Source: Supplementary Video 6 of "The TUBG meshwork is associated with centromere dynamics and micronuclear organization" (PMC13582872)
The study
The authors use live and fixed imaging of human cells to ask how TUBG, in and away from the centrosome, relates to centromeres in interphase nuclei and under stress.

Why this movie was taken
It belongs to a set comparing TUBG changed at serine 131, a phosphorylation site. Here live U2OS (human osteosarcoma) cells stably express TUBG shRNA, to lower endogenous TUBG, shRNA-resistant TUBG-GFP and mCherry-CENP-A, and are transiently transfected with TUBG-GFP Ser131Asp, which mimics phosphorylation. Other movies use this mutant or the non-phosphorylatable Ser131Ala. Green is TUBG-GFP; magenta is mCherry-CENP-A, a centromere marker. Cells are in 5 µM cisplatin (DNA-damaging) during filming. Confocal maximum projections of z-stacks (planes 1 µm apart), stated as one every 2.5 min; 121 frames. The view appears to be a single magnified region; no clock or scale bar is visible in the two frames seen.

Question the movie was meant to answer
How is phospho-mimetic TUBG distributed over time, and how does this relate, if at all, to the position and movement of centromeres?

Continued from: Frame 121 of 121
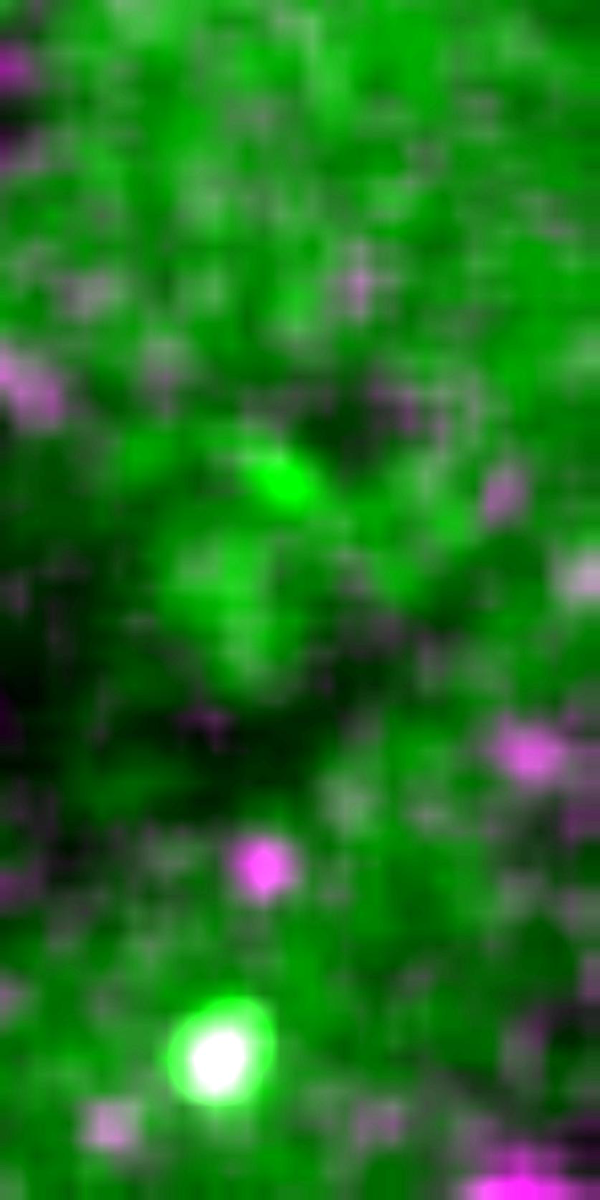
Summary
CENP-A marks centromeres, which stay embedded in interphase chromatin, while TUBG nucleates microtubules at centrosomes and is also reported in nuclei. For the first 190 min (frames 1–77), TUBG-GFP was diffuse, with a richer area, probably perinuclear cytoplasm, beyond a marker-poor gap. The diffuse signal fell to about a third by 100–115 min, then recovered, ending at about twice its starting level. Centromeres travelled mostly as a linked set, probably carried by a shifting nucleus, cell or field; much of their up-and-down wavering recurs at the same steps in a companion recording, so it is probably stage motion. Residual movements at 95–132 min suggest tilt, deformation or constrained chromatin motion.

From 192 min, compact TUBG bodies appeared and enlarged, two by 205 min and three at 230 min, then rearranged within single 2.5-min steps. They probably assembled as TUBG rose, though entry into the imaged volume or a centrosomal identity cannot be excluded. One body crossed to the far side of the dominant centromere at 235–240 min, then approached and retreated until 300 min, while a smaller one appeared at about 275 min and moved independently. No mitotic alignment was seen.

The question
Partly answered. TUBG-GFP is distributed as a diffuse pool, a richer, probably cytoplasmic area and, late on, mobile compact bodies (frames 78–121). I saw no lasting enrichment on the dominant centromere, where TUBG typically matched its surroundings. A body's passage across it (frames 94–97) did not visibly drag it, and later separations changed repeatedly (frames 100–107 and 114–121). After that passage the centromere's steps followed the scene closely, whereas the body's followed it only weakly. Position therefore relates as intermittent proximity, without evidence of coupling. Resident TUBG also carries GFP, projections hide depth, and 2.5-min sampling misses brief contact. Without matched wild-type, Ser131Ala and untreated cells, no effect can be assigned to Ser131Asp or cisplatin.

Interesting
First, TUBG bodies grew while diffuse TUBG rose, and went from two to three, then one, within 5 min (frames 92–94). A companion film of the same mutant in cisplatin shows dozens of foci across the cytoplasm that later fade, too many for centrosomes, so self-assembled TUBG foci are likeliest; centrioles remain possible. Confidence is high for the rearrangement, moderate for identity. Centrin or CEP192 labelling, photobleaching recovery and nocodazole would separate these.

Second, the larger body's core carries strong CENP-A-channel signal (frames 98–100, 103 and 121), and the small body's signal fell at frame 113 and returned by frames 118–119. Cytoplasmic foci in the companion film show it too, so bleed-through is likeliest, although its variation while TUBG stayed bright is unexplained. GFP-only controls and a far-red CENP-A tag would test this.

Third, centromere spacing sometimes changed beyond shared drift (frames 16–22 and 39–51), with one spacing shrinking as another grew in the second case. This could reflect nuclear deformation, tilt or local chromatin movement, perhaps influenced by damage. Confidence is moderate that differences exist and low on cause. Three-dimensional tracking with lamin and DNA markers, with and without cisplatin, would distinguish them.

